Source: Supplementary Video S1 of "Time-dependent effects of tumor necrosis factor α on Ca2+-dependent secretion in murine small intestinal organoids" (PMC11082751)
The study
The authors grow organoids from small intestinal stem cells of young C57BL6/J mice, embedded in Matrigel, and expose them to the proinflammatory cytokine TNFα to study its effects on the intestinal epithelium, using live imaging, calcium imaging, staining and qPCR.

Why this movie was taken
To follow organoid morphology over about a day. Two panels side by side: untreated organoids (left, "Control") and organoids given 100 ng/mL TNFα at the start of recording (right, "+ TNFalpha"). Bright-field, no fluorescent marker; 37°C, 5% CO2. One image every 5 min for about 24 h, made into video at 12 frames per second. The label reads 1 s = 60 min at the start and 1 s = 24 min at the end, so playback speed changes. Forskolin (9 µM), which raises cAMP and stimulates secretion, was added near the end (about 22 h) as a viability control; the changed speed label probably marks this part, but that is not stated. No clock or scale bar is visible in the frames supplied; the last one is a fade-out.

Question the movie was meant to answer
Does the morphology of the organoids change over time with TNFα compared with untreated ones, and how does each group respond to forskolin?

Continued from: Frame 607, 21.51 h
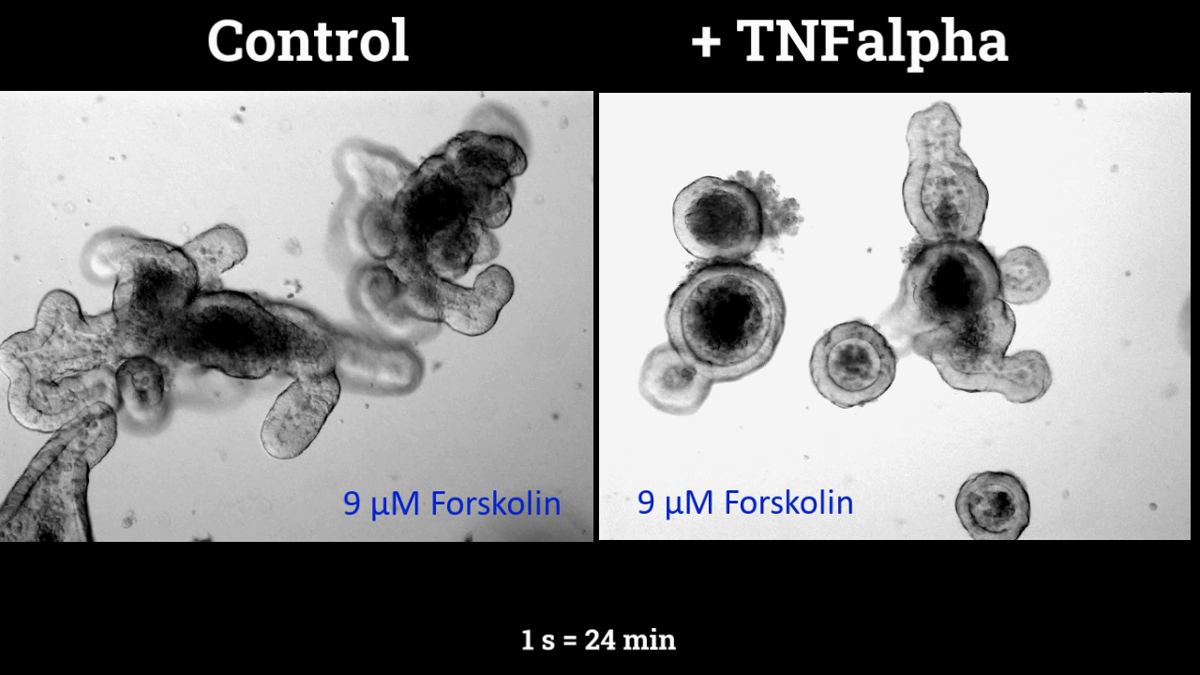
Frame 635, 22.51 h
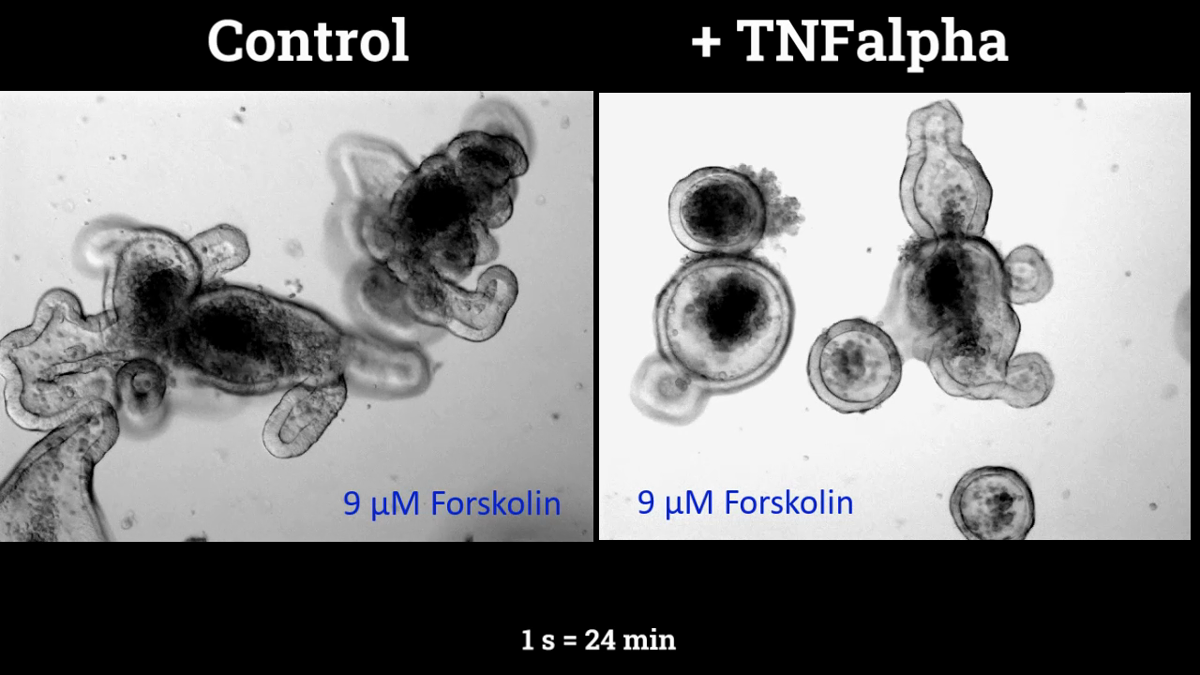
Fluid secretion now outpaces any leak in both groups, so the organoids swell outward as well as opening their lumens. The large central control body shows it most, thickening by almost 30% as its core loosens, and the lowest control arm has widened beyond the field. In the TNFα group the large spherical organoid widens by about 15%, its wall thins as cells are probably stretched, and clear fluid separates the wall from a core that loosens and sheds fragments. Its earlier darkness was therefore at least partly packed debris. The middle round organoid widens by nearly a tenth, the tall one's upper arm enlarges its lumen, and the tall one's compact core spreads along its widening body.

The most damaged organoid develops a distinct inner border around its core with only slight outer growth. Its repaired wall probably can secrete and hold fluid, though a focus shift could contribute.

Control crypt buds open clear channels inside walls that stay thick. No organoid visibly bursts, so TNFα-treated epithelium keeps cAMP-driven secretion and a working seal against gross leak. Differences in starting shape prevent a fair comparison of response size.

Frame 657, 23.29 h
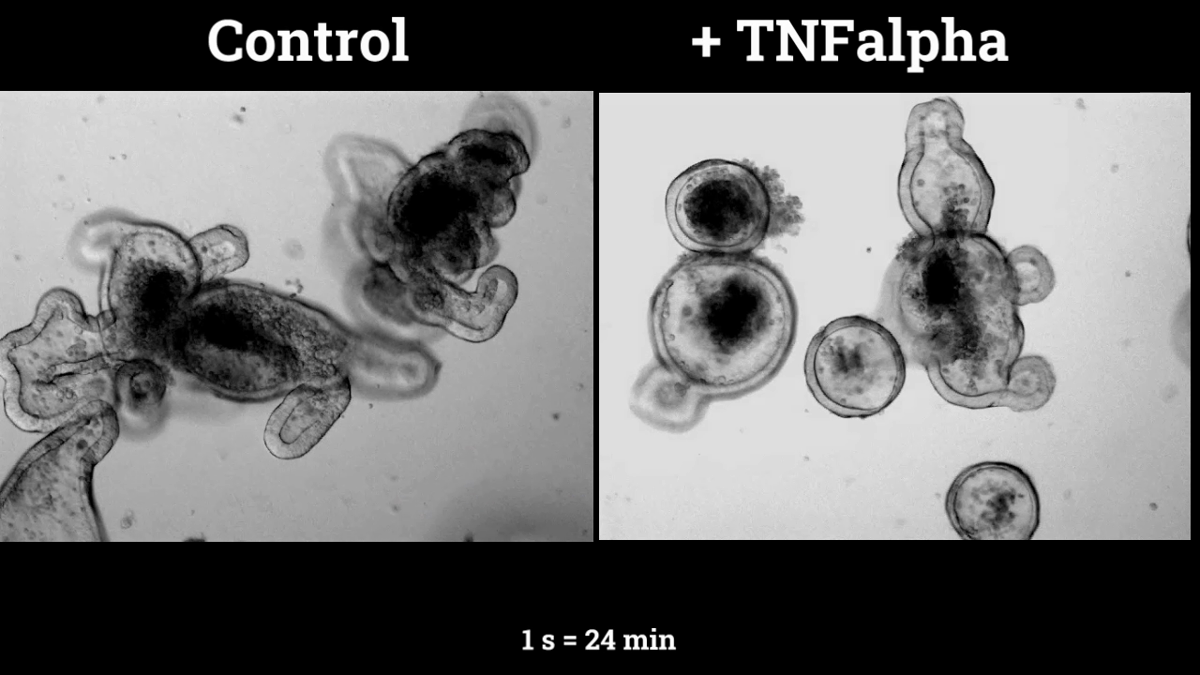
Forskolin-driven secretion is still filling the lumens faster than fluid leaks out, and the most damaged TNFα-treated organoid now clearly takes part. Its outer wall widens by several percent, a clear space opens around its core, and loose bodies appear there while the external clump stays put. Real outward growth makes a mere focus shift unlikely, so its repaired epithelium can probably both secrete and hold fluid.

The round TNFα-treated organoids swell too, each by about 8–9% in diameter, with thinner walls as their cells are probably stretched. In the tall organoid, incoming fluid breaks up and disperses the packed core, clearing its lower body. The large central control body swells by a similar fraction, about 11%, its core loosens and clears, and control bud channels widen, while the narrow control buds hardly change in outline.

Expansion shows no slowing up to the last new image, and no organoid bursts or collapses. In this field, about a day of TNFα was accompanied by one early, localised episode of cell loss but left forskolin-driven secretion and a seal good enough to retain fluid. A modest loosening of tight junctions would not show. By the slower playback label, this interval spans less than about 20 minutes.

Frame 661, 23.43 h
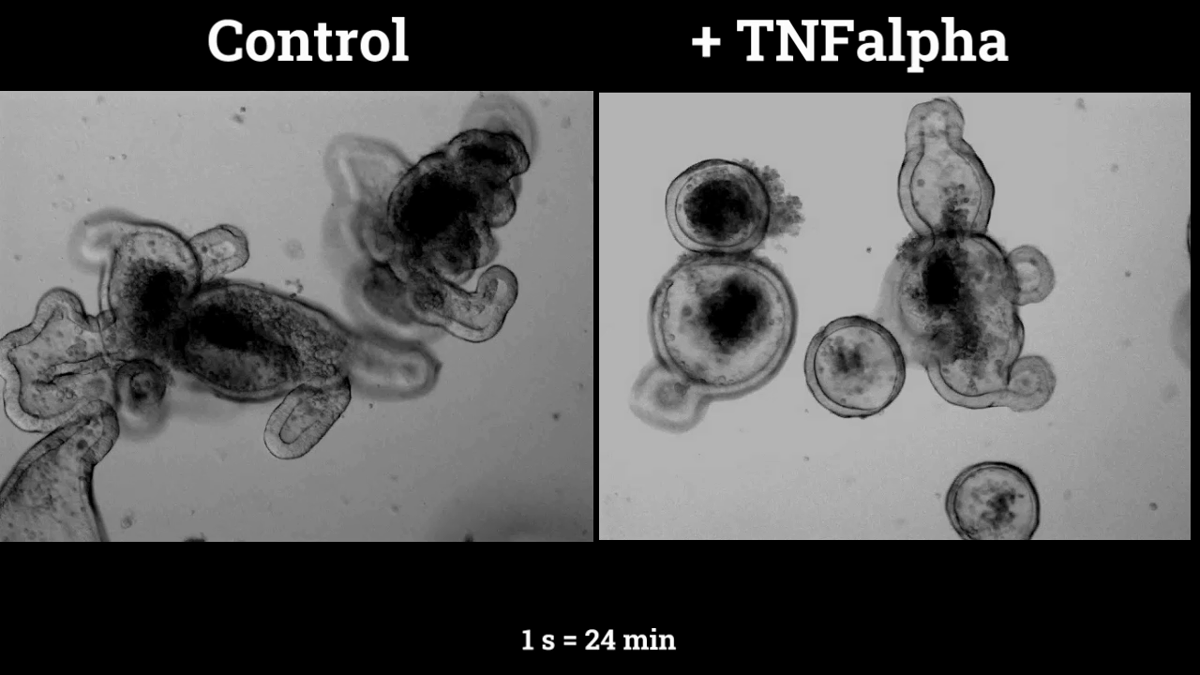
The organoids show no further response here: swollen lumens, wall thickness, loosened cores and the external dead clump keep the same form in both groups. The uniform dimming is the video's fade-out over its held last image, so it indicates neither darkening epithelium nor a plateau in secretion.

The final state still supports living, polarised epithelium in both groups, able to retain forskolin-driven fluid, including in the TNFα-treated organoid that lost cells early. Retained fluid excludes a gross leak, but not the increased paracellular permeability that TNF causes in preformed spheres of human intestinal epithelial cells (PMC3154921), nor a partial loss of secretory capacity. With few organoids of unequal starting maturity, TNFα's part in the early cell loss also remains unproven.

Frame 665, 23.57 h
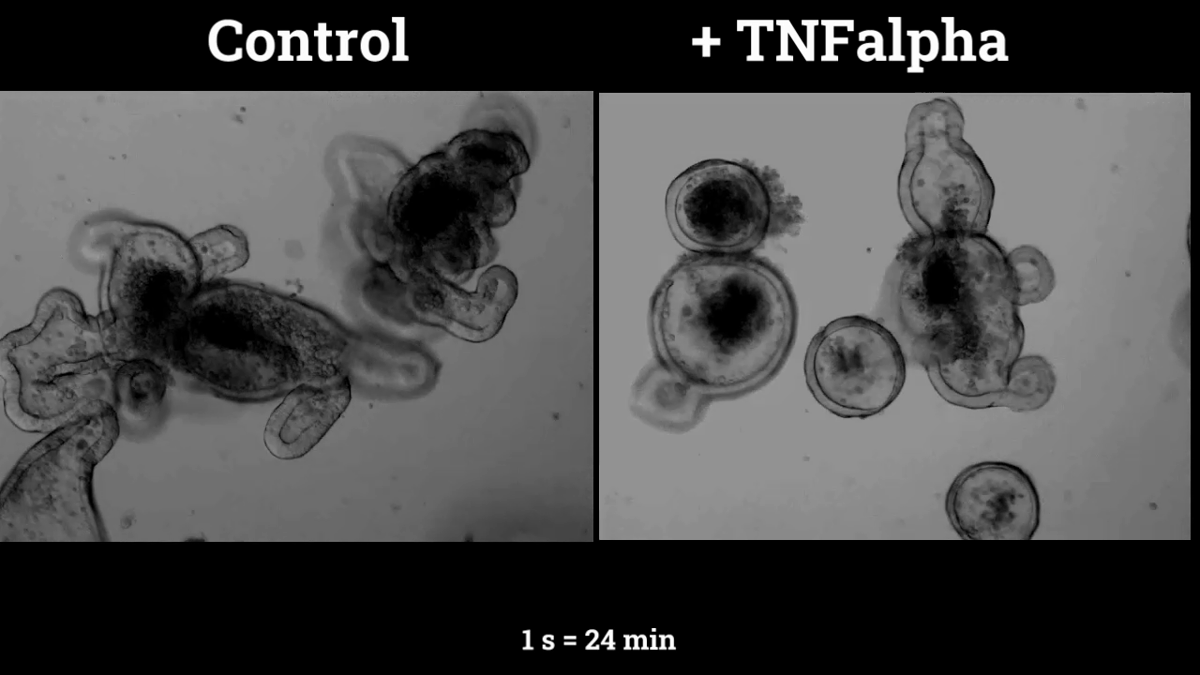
The organoids in both groups show no new biological change: lumens, wall thickness, loosened cores and the damaged organoid's external clump keep the same size and shape while the whole picture dims evenly. This is still the video's fade-out, probably over a held image, so it adds no time point to the forskolin response and cannot show whether secretion had levelled off or the lumens would have gone on filling.

What stands is the last real state: closed, fluid-filled epithelia in both groups, including the TNFα-treated organoid that lost cells early and then resealed. Living cells there probably still raise cAMP, secrete chloride and water, and hold the fluid behind their junctions. Whether TNFα weakened that secretion or modestly loosened the junctions needs measured swelling or permeability in matched organoids.

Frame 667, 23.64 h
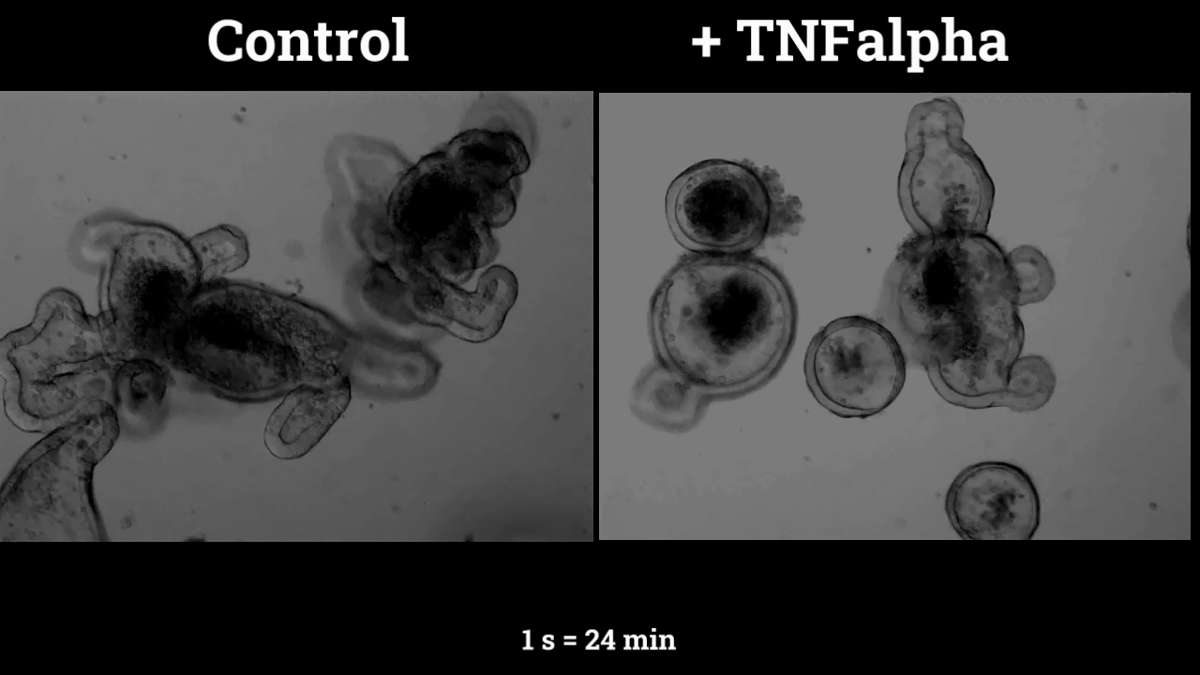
The epithelium in both groups shows no further change: lumen size, wall thickness, the loosened cores and the damaged organoid's external clump all match the previous frame while the picture keeps dimming evenly. This is still the fade-out, probably over a held image, so it says nothing about whether secretion was continuing, levelling off or being offset by leak.

The held state does show that swelling has not stretched the epithelium evenly. In the middle round TNFα-treated organoid, the wall is a continuous ring around cleared fluid but is thinner along part of its lower side than elsewhere. Cells there may be flatter or more compliant, or the focal plane may cut the sphere slightly off-centre. Its unbroken outline fits a lumen still under some pressure, but cannot exclude modest junctional leak.

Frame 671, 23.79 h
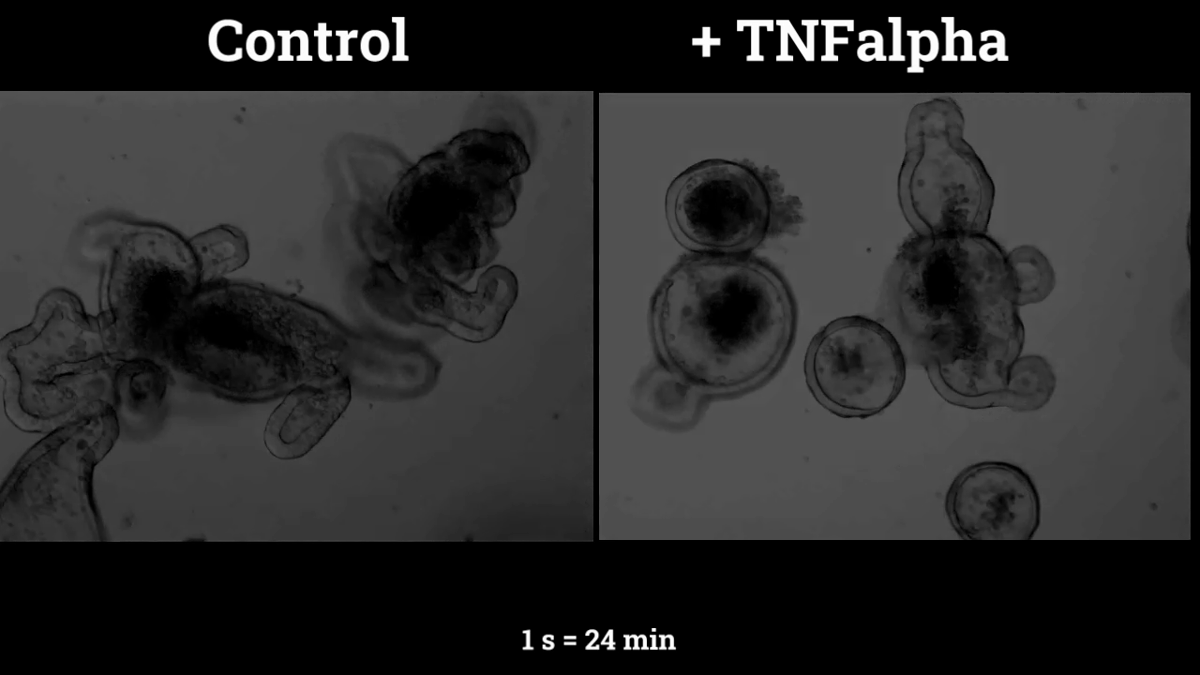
The organoids in both groups stay exactly as they were: lumens, walls, dispersed cores and the damaged organoid's external clump keep their size and position as the picture dims. This is still the fade-out, probably over a held image, so the lack of movement does not show that secretion has stopped or come into balance with leak.

The held state does show that debris does not clear along with the swelling. In the large spherical TNFα-treated organoid, fluid surrounds a dense core, with small bodies scattered near the wall. Secretion has probably diluted and loosened the shed material, but a closed lumen has no outlet for it. Some of those bodies could be freshly shed cells, but unlabelled bright-field cannot separate them from fragments of the old core, so they are not evidence of renewed TNFα-driven death.

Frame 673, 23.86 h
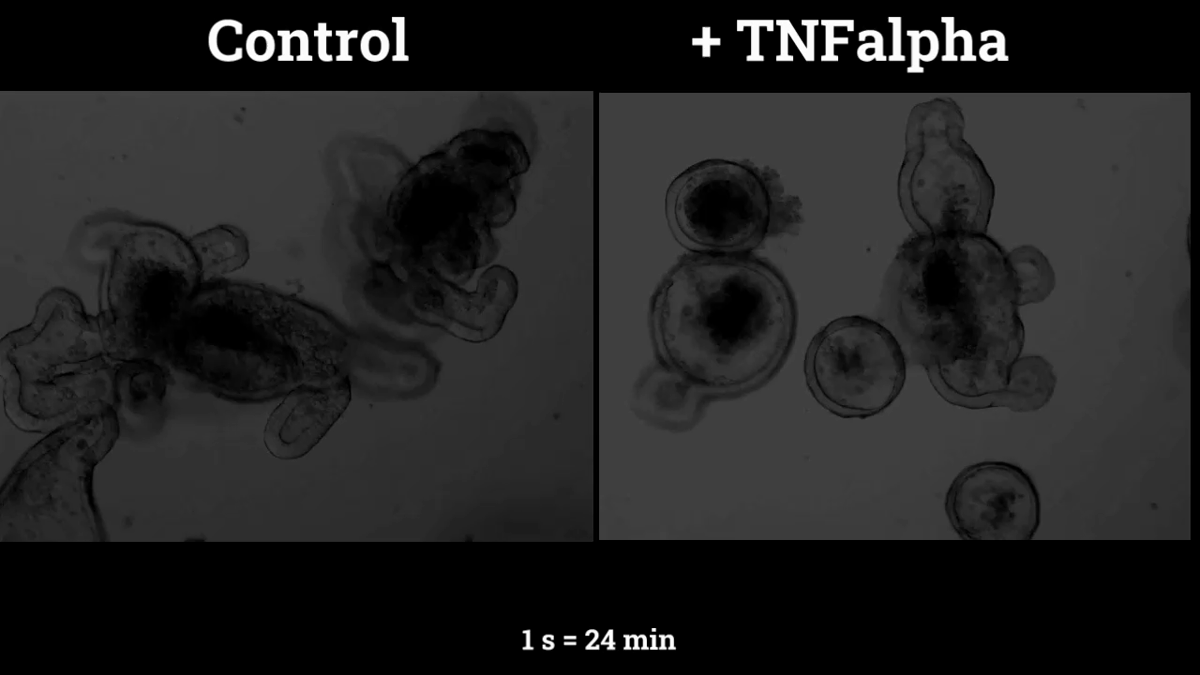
The organoids in both groups show no further change: walls, lumens, loosened cores and the damaged organoid's external clump all match the previous frame as the picture dims. This is still the fade-out, probably over a held image, so it cannot show whether secretion continued.

The held state does show that swelling has not erased the tissue's architecture. The tall TNFα-treated organoid keeps a tight waist between its upper arm and main body although both are filled with fluid, and debris at the waist hints that their lumens connect. If so, they share nearly the same pressure, and the waist probably persists because cells there are stiffer or hold more actomyosin tension, or because Matrigel confines them. Debris above or below the focal plane could mimic a connection, so this remains a guess.

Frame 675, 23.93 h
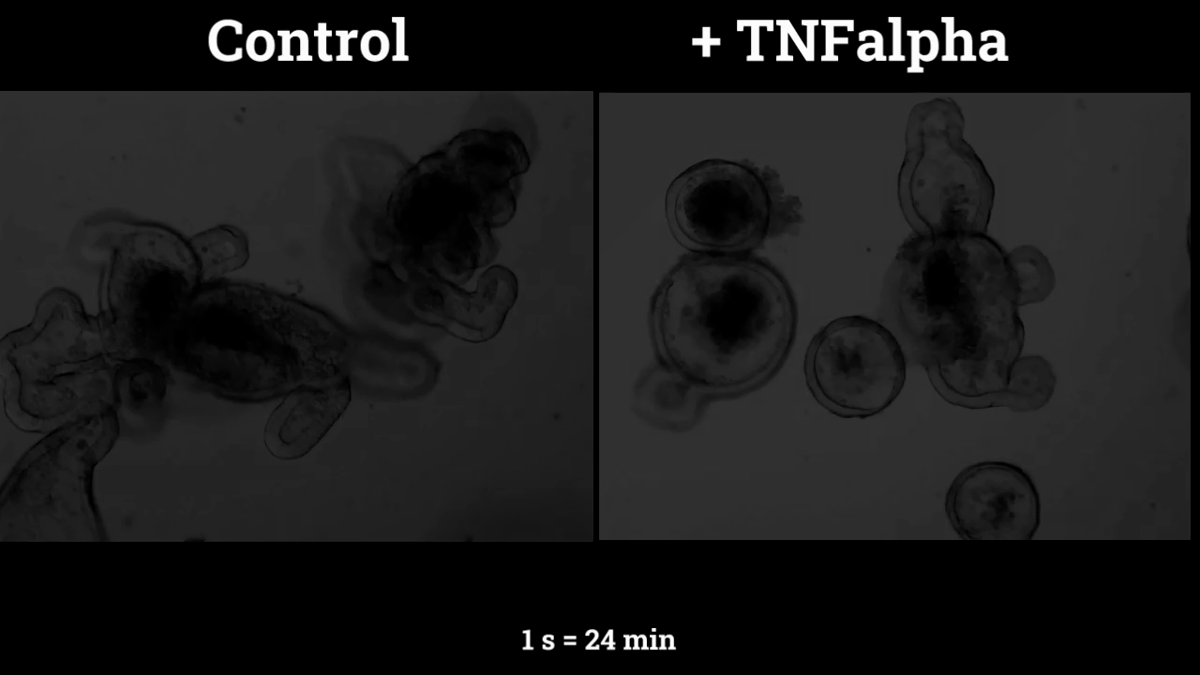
The organoids in both groups show no further change: walls, lumens, loosened cores and the damaged organoid's external clump keep the same form and position as the picture dims. This is still the fade-out, probably over a held image, so it adds no time to the forskolin response and cannot show whether secretion or leak was continuing.

The held state does show that bodies and buds have yielded differently to the fluid. The large spherical TNFα-treated organoid has a wide lumen and a thin wall, while its attached bud stays small around a dark centre, and the control buds likewise keep thick walls around narrow channels. At equal pressure, a tube or sac of smaller radius carries less wall tension, and tall, tightly packed crypt cells probably resist stretching too. The treated bud lies out of focus, however, and debris could be blocking its neck, so whether it shares the body's pressure is unknown.

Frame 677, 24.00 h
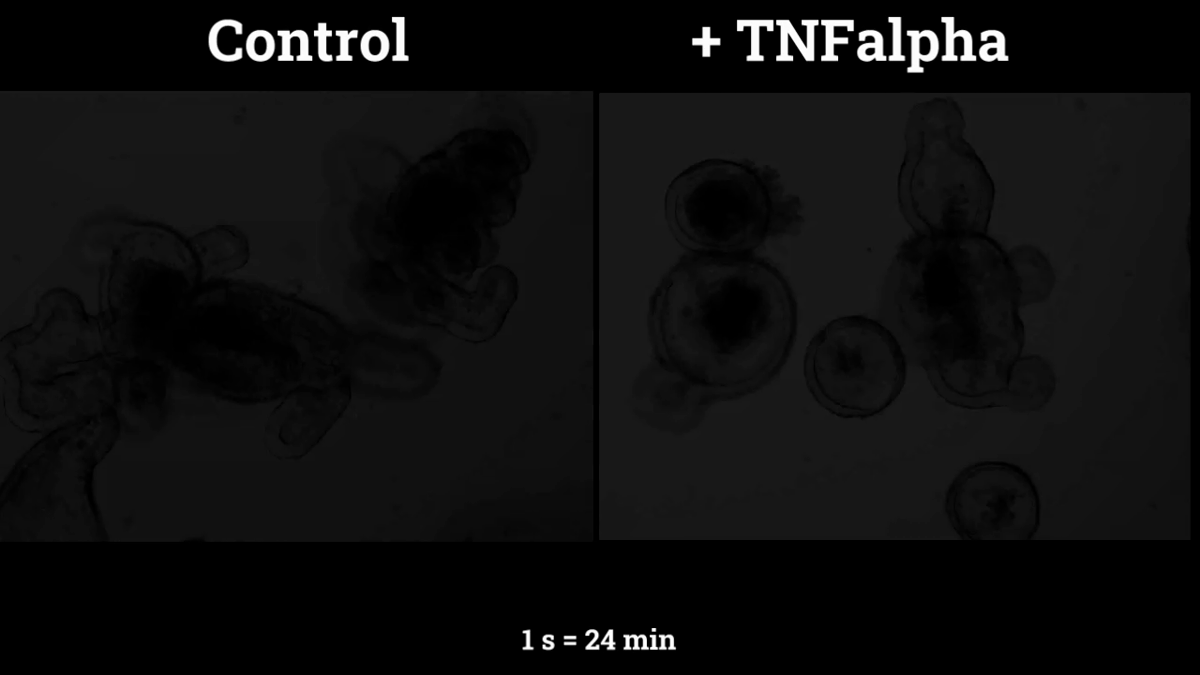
The organoids in both groups show no further change: walls, lumens, debris cores and the damaged organoid's external clump keep their form and position as the picture nears black. This is still the fade-out, probably over a held image, and fainter bud edges or debris reflect lost contrast, not thinning or clearing. Whether secretion was still outpacing leak therefore stays unknown.

The held state does show that an organoid does not need visible crypt buds to secrete. The middle round TNFα-treated organoid has no bud in this plane, yet its closed wall surrounds the fluid it gained after forskolin. In native small intestine, CFTR is most abundant in crypts and declines toward the villus tips, so this wall probably contains crypt-like progenitors or other cells with enough CFTR to drive chloride and water inward. Without markers, its cell types and any effect of TNFα on them remain guesses.

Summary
The organoids are closed sheets of intestinal epithelium: crypt buds supply new cells, shed cells collect in the sealed lumen, and secretion can inflate it. Controls extended their buds until forskolin, and one arm became lobed from about 12 h. One TNFα-treated organoid began losing rounded cells or blebs outward at about 0.9 h, rounded up by about 2.6 h, and had a continuous wall by 6–9 h. Its treated neighbours stayed intact and kept growing: the middle round one gained about 25% in diameter between 3 and 19 h, roughly doubling in volume, and the tall one lengthened its arm. Cores darkened in both groups, probably with shed cells.

After the forskolin label appeared (19.5 h in frame time, 22 h by the displayed playback speed), lumens opened in both groups by 21.51 h and swelled further by 23.29 h, diluting the cores. This fits cAMP-driven chloride and water secretion, largely through CFTR, behind junctions that retained fluid. The resealed organoid swelled too. The end is a fade-out of the held last image. Times here follow the frames; before forskolin they run about 11% short of the displayed playback speed.

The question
Partly answered. Shape changed in both groups: control buds lengthened and branched (0.00 versus 12.36 and 18.46 h), while treated organoids grew, some rounded, the tall one lengthened its arm, one lost cells early (3.20 h), and the small round ones formed no lasting buds. Unequal starting maturity, debris already outside two treated organoids, few organoids and a single field per group prevent attributing the differences to TNFα.

The forskolin result is clearer. Both groups began to swell about 40 min after the label and were still expanding at the last new image (21.51 to 23.29 h), so TNFα did not abolish viability, secretion or gross barrier function. From label to end, the central control body thickened by about 60%, the large treated sphere widened by about 35% and the middle treated one by about 22%. Geometry differs too much to rank these responses. Modest junctional leak, which TNF causes in other intestinal epithelial spheres (PMC3154921), remains untested.

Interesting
First, the damaged treated organoid expelled cells basally, resealed, then swelled with forskolin. Epithelium may survive substantial local loss and recover function. I am fairly sure of the sequence, unsure that TNFα caused it. Test: replicate organoids with TNFR1 or caspase blockade, cleaved caspase-3 imaging and dextran permeability.

Second, treated organoids became scalloped and smooth repeatedly over hours while growing, and the middle round one smoothed as it swelled. Actomyosin tension or cell packing may fluctuate, with lumen pressure flattening the folds. The shape changes are clear, the mechanism is a guess. Test: myosin and membrane reporters, mild myosin inhibition, and matched untreated round organoids.

Third, bodies stretched thin while buds kept thick walls and narrow lumens, in both groups. Smaller radius, stiffer crypt cells or debris-blocked necks could explain this. I am moderately confident of the pattern, less of the cause. Test: three-dimensional imaging of wall and lumen during forskolin, with CFTR inhibition, lumen dye injection and stiffness measurements.

